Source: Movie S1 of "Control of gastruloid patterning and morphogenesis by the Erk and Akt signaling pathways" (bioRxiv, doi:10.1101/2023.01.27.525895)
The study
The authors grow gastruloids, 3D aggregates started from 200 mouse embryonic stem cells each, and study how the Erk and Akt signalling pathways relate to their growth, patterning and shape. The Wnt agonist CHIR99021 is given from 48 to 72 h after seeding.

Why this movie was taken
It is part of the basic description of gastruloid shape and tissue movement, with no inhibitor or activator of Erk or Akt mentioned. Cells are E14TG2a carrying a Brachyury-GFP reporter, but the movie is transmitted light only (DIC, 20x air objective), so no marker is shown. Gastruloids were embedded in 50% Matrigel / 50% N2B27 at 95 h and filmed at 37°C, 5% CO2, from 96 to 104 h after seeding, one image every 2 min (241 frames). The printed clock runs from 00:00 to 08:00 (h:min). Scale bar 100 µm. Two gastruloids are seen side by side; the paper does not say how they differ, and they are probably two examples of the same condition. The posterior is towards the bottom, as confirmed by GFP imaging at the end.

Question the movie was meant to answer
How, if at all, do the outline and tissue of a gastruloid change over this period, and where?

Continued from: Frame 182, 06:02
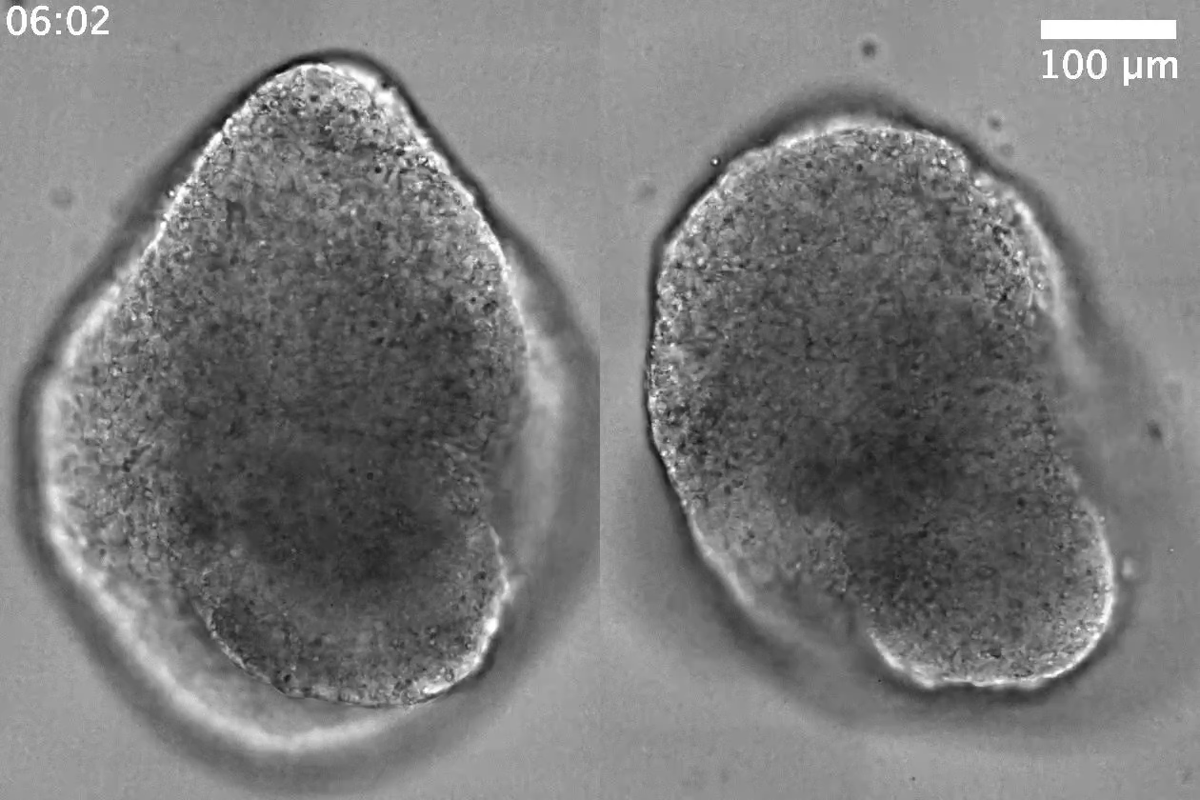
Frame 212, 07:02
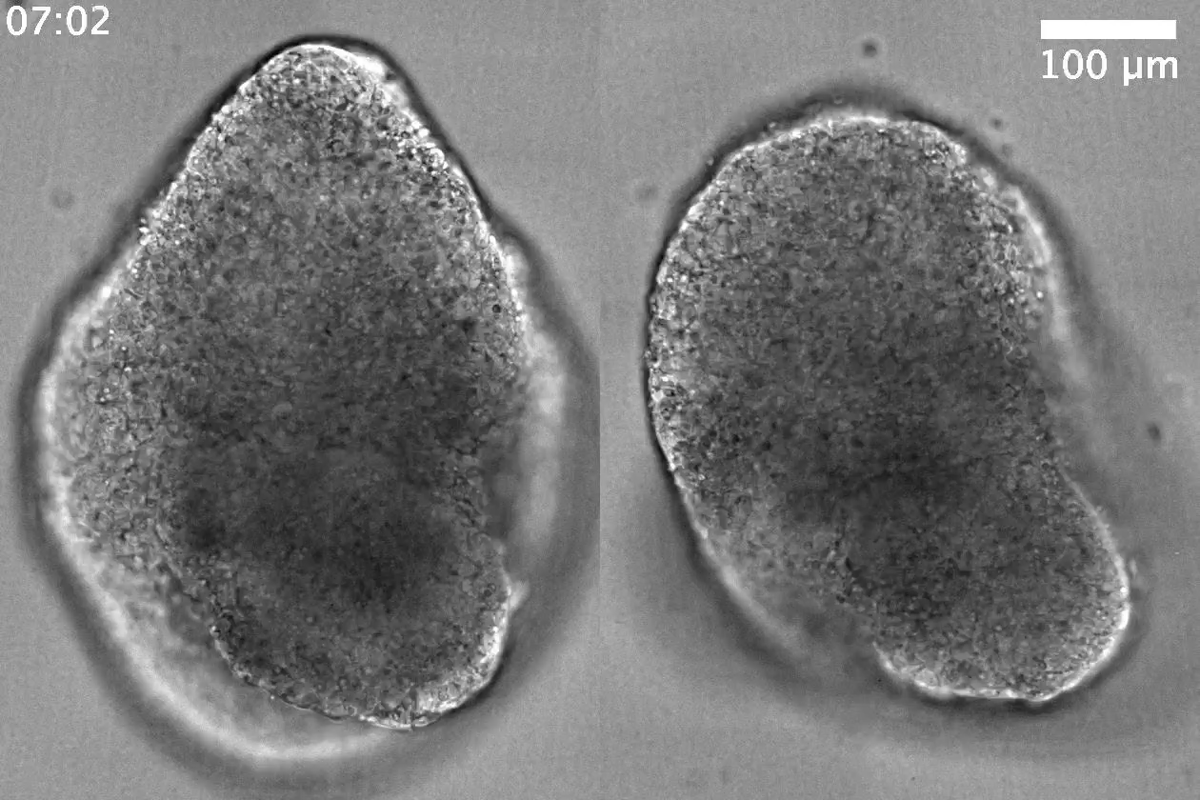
The left gastruloid is building its posterior lobe while still elongating at both ends. Its sharply focused posterior tissue advances by about 15 µm and leans toward the stepped flank, following an oblique core flow of about 10 µm/h, while the blurred outline behind it moves less. Unequal movement at different depths, with the step persisting, favours local extension over a simple focus shift, though a tilted surface could contribute. Anterior tissue moves outward at about 13 µm/h, the cone gains roughly 15 µm and the sides barely widen, again fitting axial rearrangement, probably with some growth.

The right gastruloid's lobe continues obliquely, its tip and flank each gaining about 10 µm, so the sideways bias persists. The cleft-side edge moves along with it and the opposite flank remains a shallow slope. The main body now moves the other way: tissue in its anterior part and along the cleft-side flank shifts anteriorly at about 8 µm/h, and the anterior margin moves outward by about 5 µm. This gastruloid has thus changed from a one-way posterior stream to two diverging flows, like its neighbour. The lobe's base lies between them and is probably being stretched. The tip becomes less evenly rounded, so advance again outpaces smoothing by surface tension.

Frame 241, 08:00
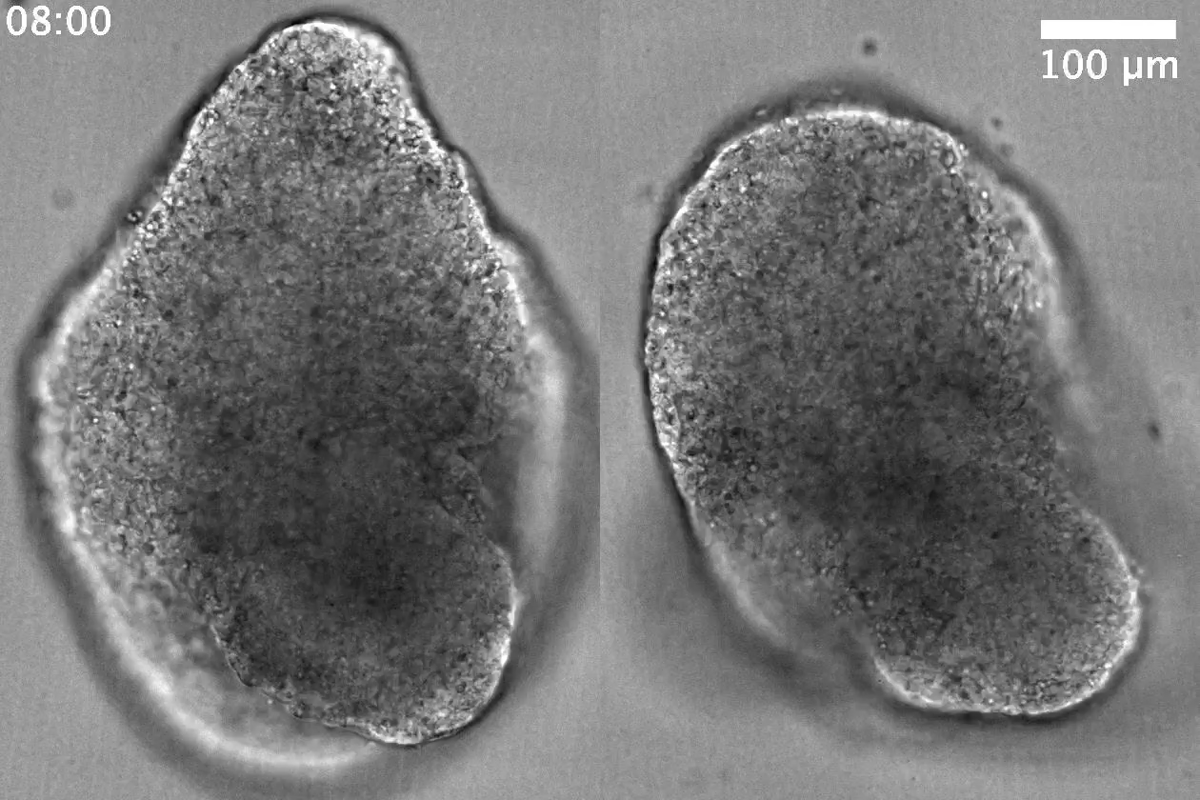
The left gastruloid now clearly has a posterior lobe. A crease deepens beside the stepped flank and the sharply focused tip rounds off, advancing about 12 µm while the blurred outline moves only a few, which favours local extension over a focus shift. Anteriorly it gains another 15–20 µm, as tissue there moves outward at about 13 µm/h, and the sides pinch in behind a rounded cap, probably through rearrangement. A few rounded cells protrude from the anterior flank, possibly being shed. Across its widest part, blurred tissue included, it measures about 385–390 µm against about 335 µm at the start, nearly all of it gained before 05:00.

The right gastruloid's lobe gains about 10 µm posteriorly and slightly less sideways, while its tip becomes smoothly rounded again, as cohesion would do. Tissue in its anterior part still moves anteriorly at about 8 µm/h, but the margin there advances only a few micrometres, so that tissue probably spreads beneath the margin or out of the focal plane.

Over eight hours the left example lengthens by about 190 µm from both ends and the right by about 110 µm, mainly posteriorly. Both form off-axis posterior lobes in the direction of their core flow. The share of this flow driven by rearrangement or by proliferation cannot be separated here.

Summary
A gastruloid breaks the symmetry of a cohesive cell mass. In other work, its posterior comes to hold Brachyury-expressing, tailbud-like cells, and tissue flows directed to the future tip, with backflow at the periphery, accompany this (PMC9033300). Here both aggregates start at 00:00 compact and barely elongated, and both flow coherently inside.

The right gastruloid lengthens by about 110 µm, some 100 µm of it posterior. Until about 03:26 most of its core streams posteriorly at 7–15 µm/h into a lobe evident by 00:56, whose tip advances fastest before 01:48 and then at roughly 10–15 µm/h. The stream then shrinks back to the lobe, and after 06:02 the main body moves anteriorly instead. The lobe swells sideways after 03:00 and moves obliquely after 05:02. The main body's greatest width hardly changes.

The left gastruloid lengthens by about 190 µm from both ends, with opposed flows diverging from a nearly still middle throughout. An anterior cone forms by 03:26 and a rounded cap by 06:02. A flank notch at 01:48 becomes a curved inner edge by 02:36, a shoulder by 04:14 and a creased lobe by 08:00. It widens by about 55 µm, almost all before 05:02.

Margins stay mostly continuous, so the tissues deform cohesively.

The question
Yes, the outlines change markedly: both gastruloids go from near-round to elongated and asymmetric. In the right one, outline change is concentrated posteriorly: between 00:00 and 08:00 the lobe extends while the anterior margin shifts only about 10–15 µm. In the left one, both ends extend by comparable amounts, about 100 µm anteriorly and 90 µm posteriorly. A posterior lobe is therefore common to both, but exclusively posterior elongation is not.

The tissue moves too, and its texture lets the collective motion be followed. Core tissue flows into the posterior lobe in both, and flank tissue on the other side moves slowly anteriorly, in the left from about 02:36 and in the right from about 04:14. The lobes are thus fed from the body, at least early on, rather than built only by division at the tip.

Single cells, division and volume remain unreadable in transmitted light, blurred tissue leaves depth uncertain, slow rolling could add to the right one's apparent flow, and there are only two examples. In other gastruloids proliferation is spread throughout while the tissue lengthens and narrows (PMC10866519), and elongation survives near-complete growth arrest (PMC13756060), so rearrangement is a plausible main driver of elongation. The left one's widening is about what uniform growth at a 10–12 h doubling time would give; its extra length is not.

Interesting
The left anterior extends about 100 µm, at a rate that rises from about 10 to 16 µm/h, and the right body joins in with anterior flow late. Anterior tissue may extend actively, be pushed by growth, or receive the return flow from the flanks. I am confident of the movement, not the cause. Tracking sparsely labelled cells on a light-sheet microscope, alongside Brachyury and anterior markers, would test this.

In the left gastruloid the core flows obliquely toward one flank before a lobe is visible there, so flow may set the lobe's position. Confidence is moderate, since depth is not resolved. That both lobes bend toward the same side says little: the view of each aggregate around its long axis is arbitrary, and there are only two. Flow maps from many gastruloids at several depths, with beads to report gel deformation, would separate intrinsic bias from uneven resistance.

In the left gastruloid, anterior and flank tissue becomes coarser and more granular by 06:02–08:00, while the lobe keeps a finer texture; the right one shows no clear equivalent change. Packing or adhesion may differ along the axis, though thickness and focus could contribute; confidence is low. Membrane labelling, cadherin staining and death markers in 3D would test it.

